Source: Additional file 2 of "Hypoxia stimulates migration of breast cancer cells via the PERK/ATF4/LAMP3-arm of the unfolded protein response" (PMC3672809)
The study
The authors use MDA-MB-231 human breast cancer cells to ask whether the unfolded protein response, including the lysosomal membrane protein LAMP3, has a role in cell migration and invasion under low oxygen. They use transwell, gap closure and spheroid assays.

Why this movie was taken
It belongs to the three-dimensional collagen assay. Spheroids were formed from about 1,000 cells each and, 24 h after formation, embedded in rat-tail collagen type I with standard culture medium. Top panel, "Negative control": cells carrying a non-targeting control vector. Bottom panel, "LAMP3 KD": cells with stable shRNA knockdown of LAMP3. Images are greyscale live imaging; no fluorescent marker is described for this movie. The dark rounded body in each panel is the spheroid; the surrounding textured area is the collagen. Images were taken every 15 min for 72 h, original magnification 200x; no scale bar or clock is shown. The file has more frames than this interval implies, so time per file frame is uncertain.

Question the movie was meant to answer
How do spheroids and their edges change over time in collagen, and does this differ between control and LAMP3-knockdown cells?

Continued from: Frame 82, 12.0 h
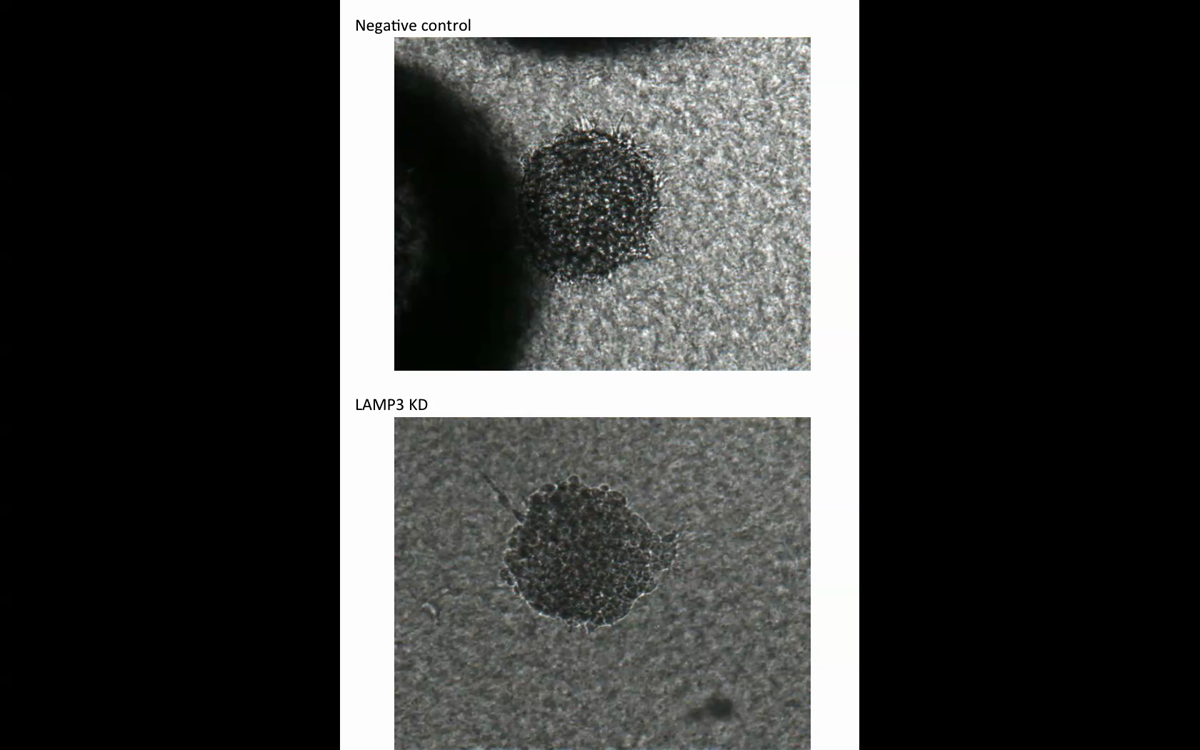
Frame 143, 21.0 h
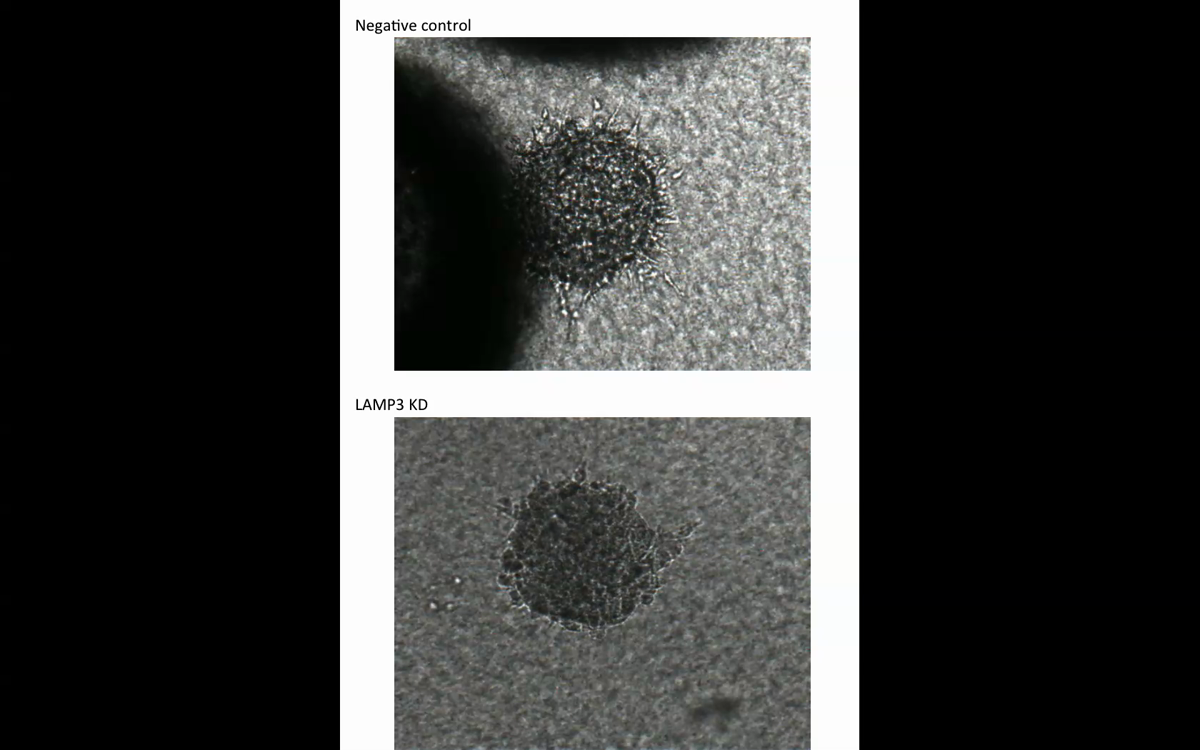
The control has moved from probing to early invasion. Until about 15 h its rim carries mostly short spikes; a long process stands on the open flank by 15.6 h, from about 16.6 h many rim cells lengthen radially into the collagen, and by 18–21 h a beaded, probably multicellular strand grows from the lower margin. The cell in the long process then compacts into a teardrop that lies apart from the rim from about 20.3 h. One small, tapered cell above the rim also looks separate by 18.1 h, and an elongated cell at the lower flank parts from its neighbours at 21 h, though thin links could be out of focus. Cells are probably extending, gripping fibres and pulling their rears free, with some followers using opened paths; matrix cutting is not visible.

The knockdown advances less. Its upper-flank chain shortens rather than escaping, suggesting its grip failed or its cells turned back. The side cluster extends again from about 15–16 h, with one process on each side, and becomes a tapered wedge, so its blunting was a pause. A new projection rises from the upper margin, but most rim cells remain rounded.

The difference fits LAMP3 supporting sustained invasion, but it is still one spheroid each, under unequal contrast.

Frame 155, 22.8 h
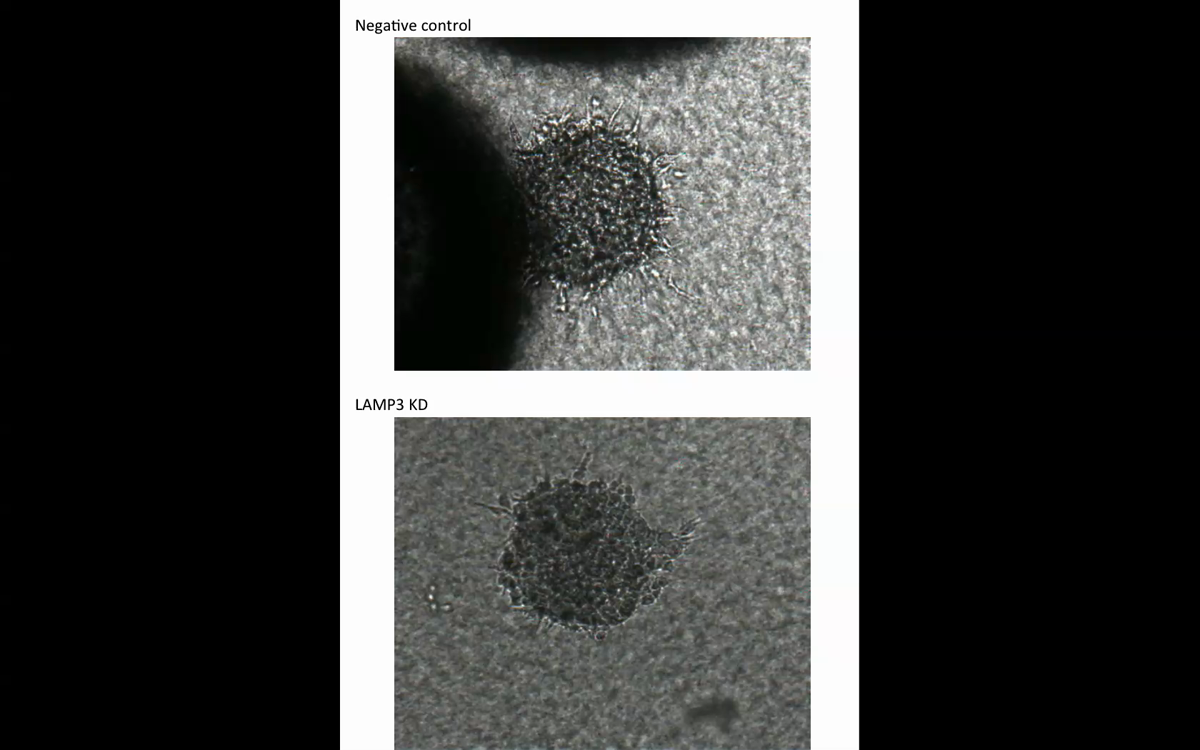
The knockdown's leading cells have resumed extending, while the control remodels cells and protrusions it already had. On the knockdown's upper flank, a long, thin process again reaches into the collagen, mostly after 22.2 h, so the earlier shortening there was a pause rather than lasting failure of grip. The upper-margin projection lengthens, the side wedge ends in several fine points, and short spikes appear along the lower rim. These cells are probably rebuilding actin-based protrusions on fibres, although sharper cell borders suggest a focus shift that could exaggerate the finest ones. Much of the rim remains rounded.

In the control, the teardrop-shaped cell beyond the open flank lengthens by 21.9 h, rounds up at 22.2–22.7 h and is only slightly tapered at 22.8 h, so it cycles between gripping and letting go within about an hour. The small tapered cell above the rim also rounds up. The elongated cell at the lower flank now shows a gap of collagen behind it from about 21.9 h, so it has probably detached. The beaded strand loses its faint distal part late, probably through retraction or defocus. The control still has more radial protrusions, but the knockdown's renewed activity argues against a simple block to protrusion and favours a difference in how many cells invade.

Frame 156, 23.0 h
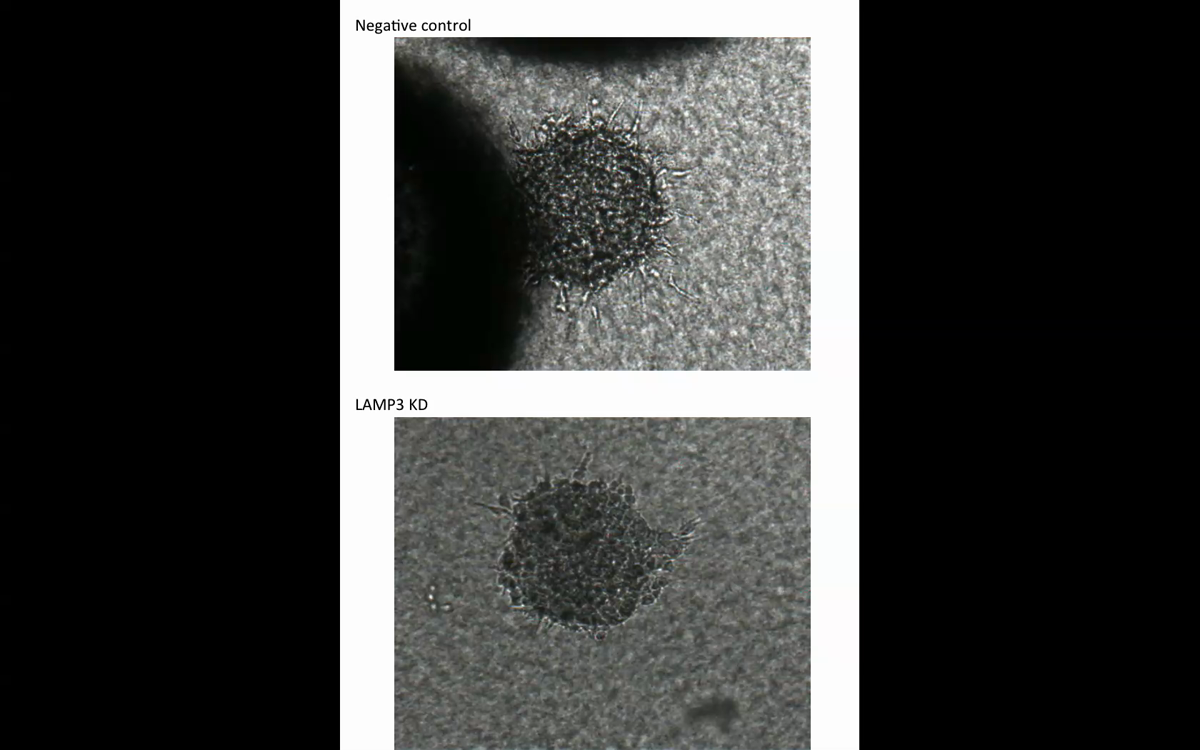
The control's rim cells are lengthening along paths they already occupy, with no visible new detachment. Beyond the open flank, the compact, teardrop-like cell draws out again into a slender radial one, its rear close to a cell on the rim. A thin, curved process farther along that flank now reaches farther into the collagen. At the lower rim, a short cell gains a fine tapering tip and a neighbouring hair-like process lengthens. Actin-driven extension along fibres, with integrin grip holding the new length, would probably explain this; the texture inside the mass also shifts, so focus may exaggerate the finest tips.

The elongated cell outside the lower flank keeps its place and shape, so it is not advancing measurably, and the upper spikes persist.

The knockdown panel repeats its previous image, so its long process, upper projection and wedge cannot be said to have held still or stalled.

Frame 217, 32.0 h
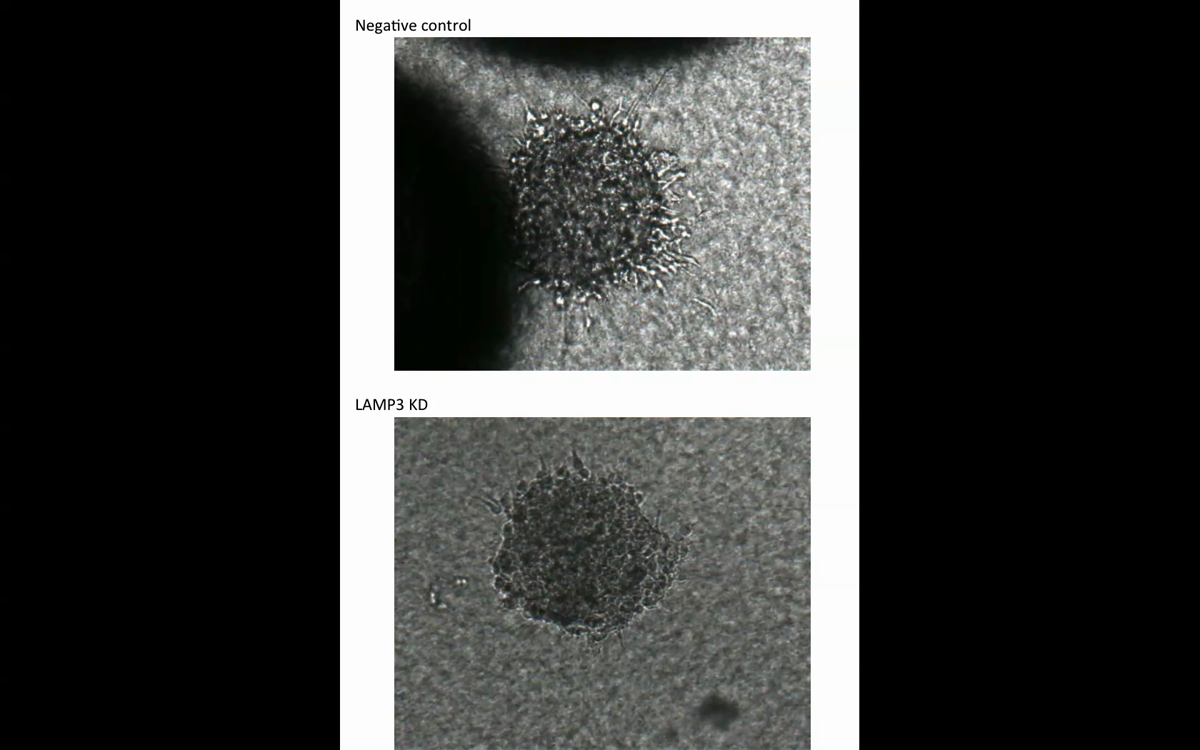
The control is releasing cells into the collagen, while the knockdown's protrusions form and collapse with little net advance. The elongated cell outside the control's lower flank moves outward by about a quarter of the spheroid's starting width by 27.7 h, then holds its place and stays elongated, now clearly separate. A second small cell separates below the mass by about 25.9 h. From about 26–28 h, the open flank fills with radially elongated cells, which close in on the cell already lying beyond it, and a long, thin process grows from the upper rim after 29 h. Probably more rim cells now hold integrin grip while pulling forward. The small cell above the rim stays rounded through 32 h, while another, near the dark body, tapers outward at 23–24 h, rounds up and fades by about 28 h, through either death or defocus.

In the knockdown, the upper projection is lost by 24.4 h and another spike appears nearby by 30.5 h. The upper-flank cells round up by 26.8 h, then only partly re-extend, and the side wedge collapses into a rounded bulge. No knockdown cell visibly detaches, so LAMP3 loss appears to limit sustained advance more than protrusion itself, perhaps through weaker adhesion or matrix cutting.

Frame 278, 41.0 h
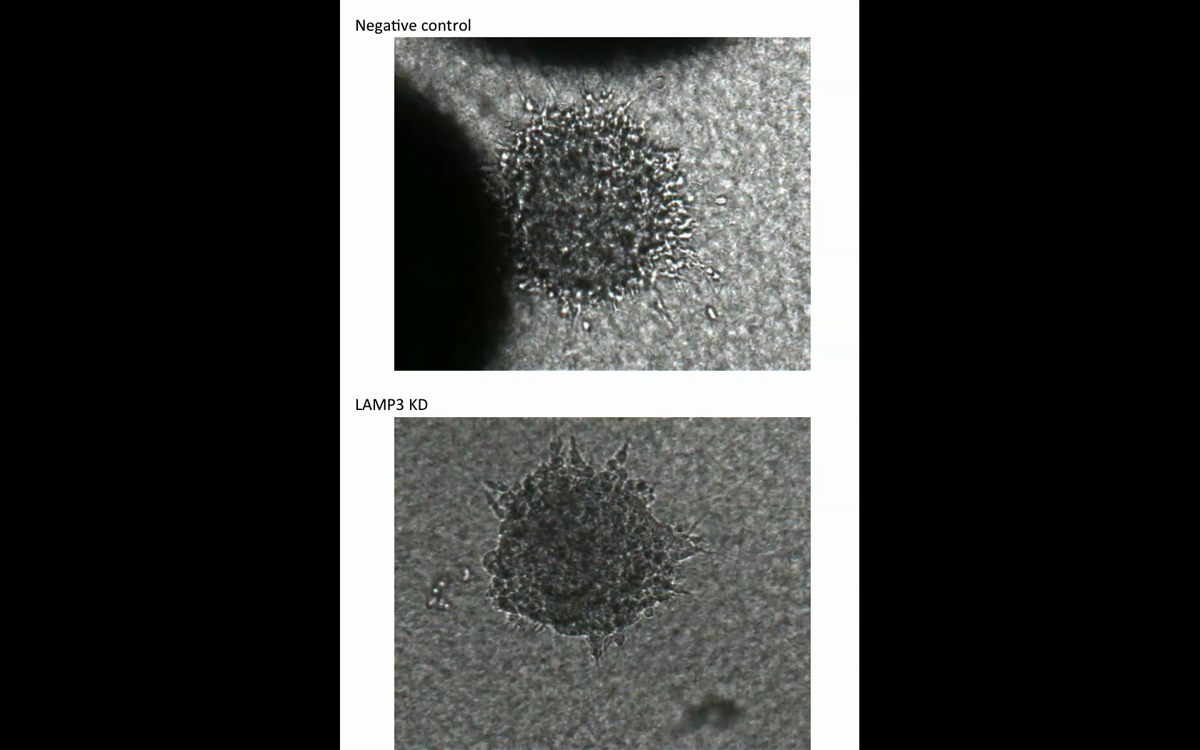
The knockdown has entered a more productive phase of protrusion, while the control keeps releasing cells. In the knockdown, the side wedge re-extends as a long process by 35.4 h and later fans into several points, the upper spikes grow into several broad-based, tapered projections, mostly after 36 h, and a lower projection lengthens late. Whole cell bodies, not just fine processes, now seem to be pulled outward, probably because integrin grip holds long enough for actomyosin to pull on it. The 32.0 h reading of little net advance therefore did not last, and delayed or slower invasion fits better, although no knockdown cell clearly detaches.

In the control, a small rounded cell lies beyond the open flank by about 34.5 h, where a thin process had reached at 32.4–33.6 h, so it probably travelled out along that path; another sits at or near a strand's tip. The earlier escapee shortens by 36.0 h, lengthens again around 38 h and is compact at 41 h, probably alternating grip and retraction. The long upper process is lost, leaving a faint rounded outline near its former tip, perhaps a detached cell out of focus. As the dark body slowly draws back, two long processes show on the flank it covers, clearest at 35–39 h, so the control invades there too.

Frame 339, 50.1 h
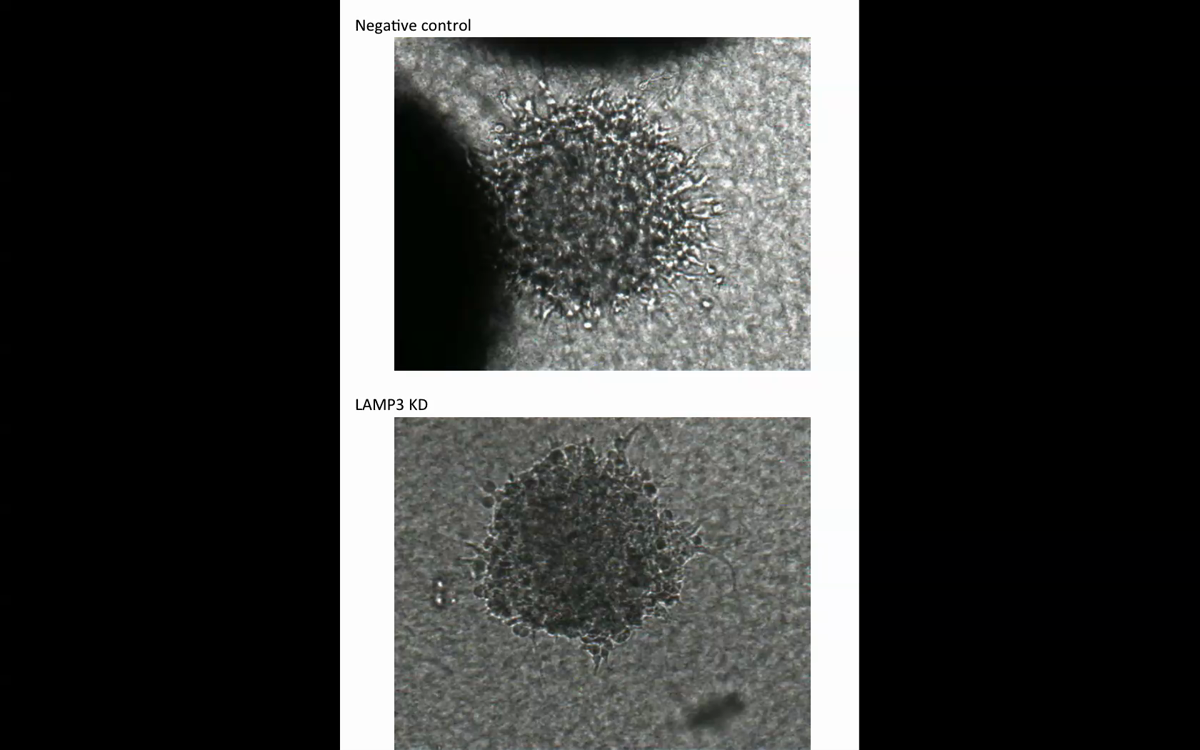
The control's invasion is broadening into collective radial outgrowth, while much of the knockdown's recent advance is lost. The control's open flank now carries a dense fringe of elongated cells, reaching about as far as the small cell previously isolated there. Leaders probably hold integrin grip while followers use opened paths. The cell at the strand tip separates and spreads by 45.5 h, compacts at about 47 h and is replaced by two small bodies by 50 h, perhaps through division. The faint round outline above the rim lengthens from about 44 h into a long, beaded form, favouring a living cell over debris. The lower-flank escapee rounds up from about 44 h and stays nearly in place, so detachment has not meant continued migration.

In the knockdown, two of the upper projections shorten by 42.5 h and a remaining spike disappears by 48.6 h, leaving mostly rounded lobes. Yet long, curved, hair-thin processes extend from the side wedge and, late, from the upper rim. One cell low on the flank does leave the rim: it points outward at 43–46 h, lies apart with collagen behind it at about 46.1–47.4 h, rounded and at most thinly tethered, then rejoins the rim by 47.7 h. Knockdown cells can therefore protrude and even let go, but this one did not keep its gain, probably for want of grip, contractile pull or matrix cutting.

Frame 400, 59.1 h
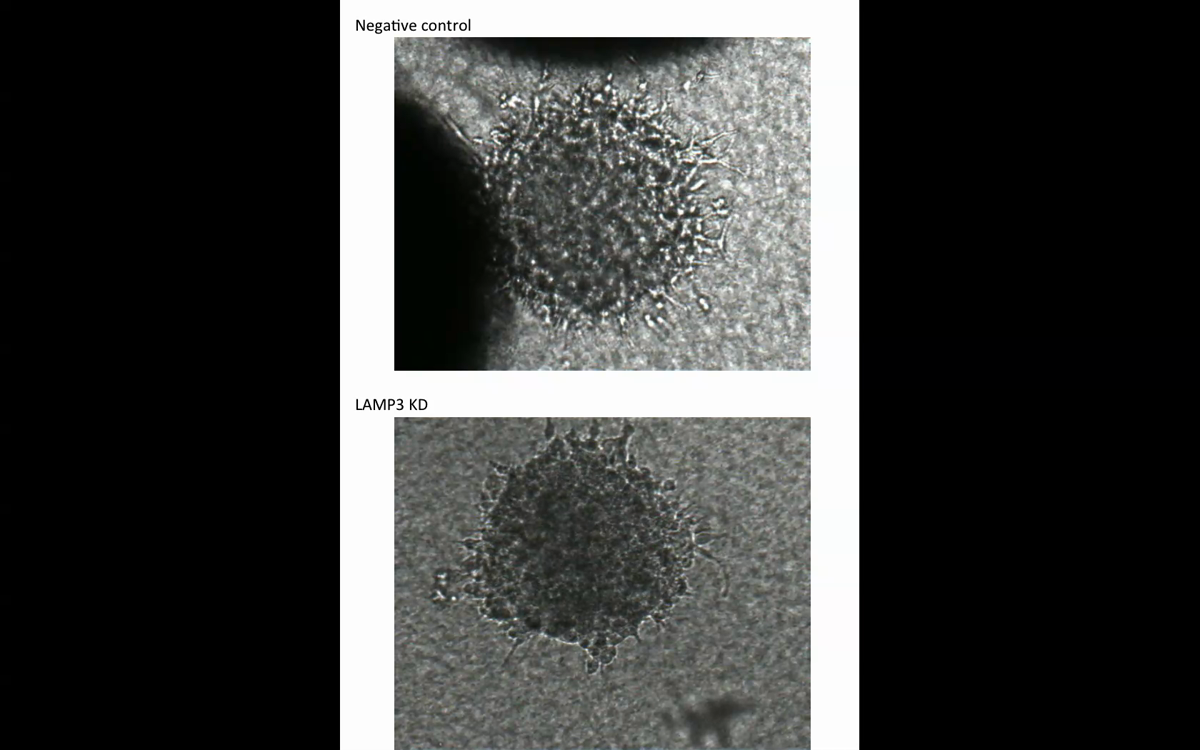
The control's leaders now extend farther from the mass and branch, while the knockdown's rim returns to protruding. On the control's open flank, several slender cells draw out into long, forked processes, mostly after 56 h, and neighbours lower down join into a loop-like array. Cells probably hold several adhesions on collagen at once and follow shared paths. Thin cells also lengthen along the dark body's edge from about 54.5 h, perhaps guided by that boundary. The lower-flank escapee stays compact, with other small cells now at or just beyond the rim beside it.

In the knockdown, the upper projections regrow from about 54.5 h and reach the limit of the field by about 57 h, so the loss noted at 50.1 h was another retraction phase and their true length is now cut off. The side wedge's hair-thin curved process persists and thickens at its base from about 56 h, suggesting cytoplasm is following it, beside a rounded cell on a short stalk. The lower spikes round into lobes, but another long, thin process grows beside them from about 55 h. Bright bodies that were separate beside the opposite flank now nearly meet its enlarged rim; they could be cells or debris, so they do not show detachment. LAMP3 loss still appears to reduce invasion rather than abolish it.

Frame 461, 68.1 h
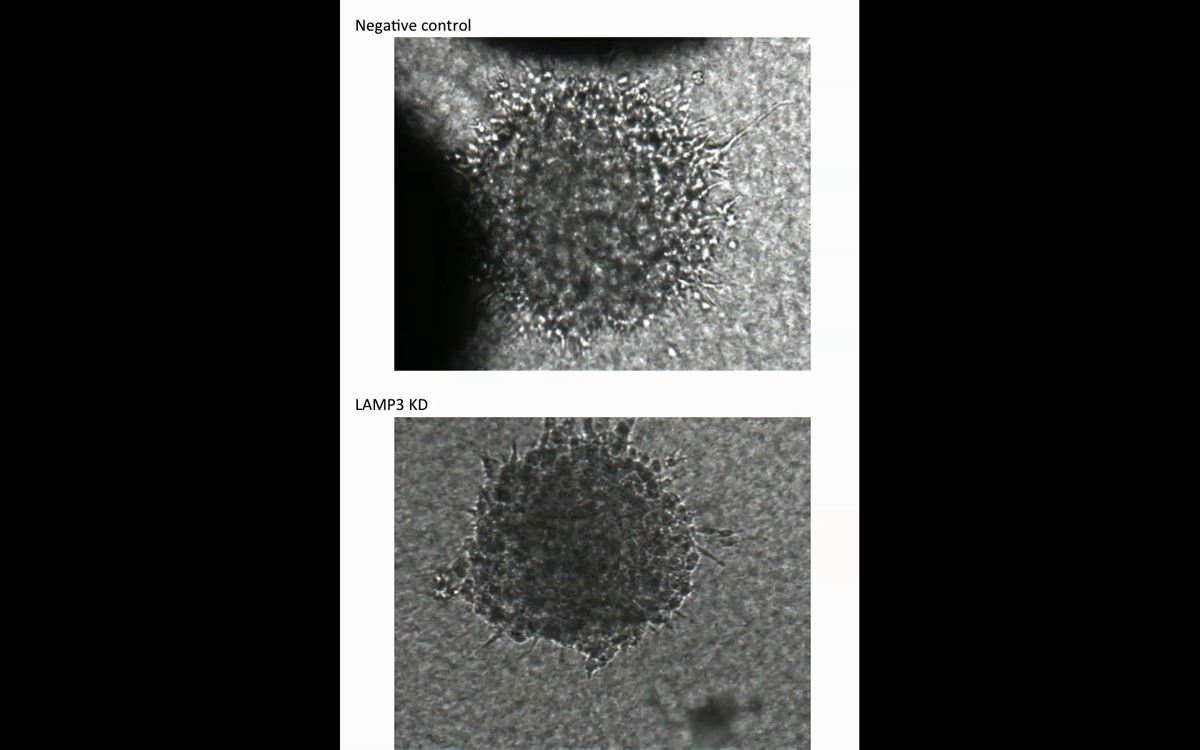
The control is now expanding on a broad front, led by one persistent strand. On its open flank, the forked processes give way to a single long process that lengthens from about 62 h and keeps its path to 68.1 h, which suggests stable integrin grip along one collagen track. The loop-like array breaks up into shorter radial cells while the rim spreads outward. The lower-flank cell that had stayed compact for about 16 h is elongated again at 61–63 h, alongside cells from the advancing rim, so its pause was probably not death. A separate cell lies farther below the mass by 63.6 h. The beaded form above the rim becomes a round body, through division, death or retraction.

The knockdown also advances, but mostly as attached groups. Its upper projections broaden into a lobed outgrowth, new spikes rise beside them, and the lower lobes draw into a tapered wedge by 65.2 h, reversing their earlier rounding. The curved side process straightens and shortens, while the stalked cell beside it lengthens into a beaded strand, probably of two or three cells; the thin lower process retracts by about 62 h. The bulging rim now meets the bright bodies, with no clear escape. LAMP3 loss thus seems to limit reach and release more than collective spreading, in this one pair.

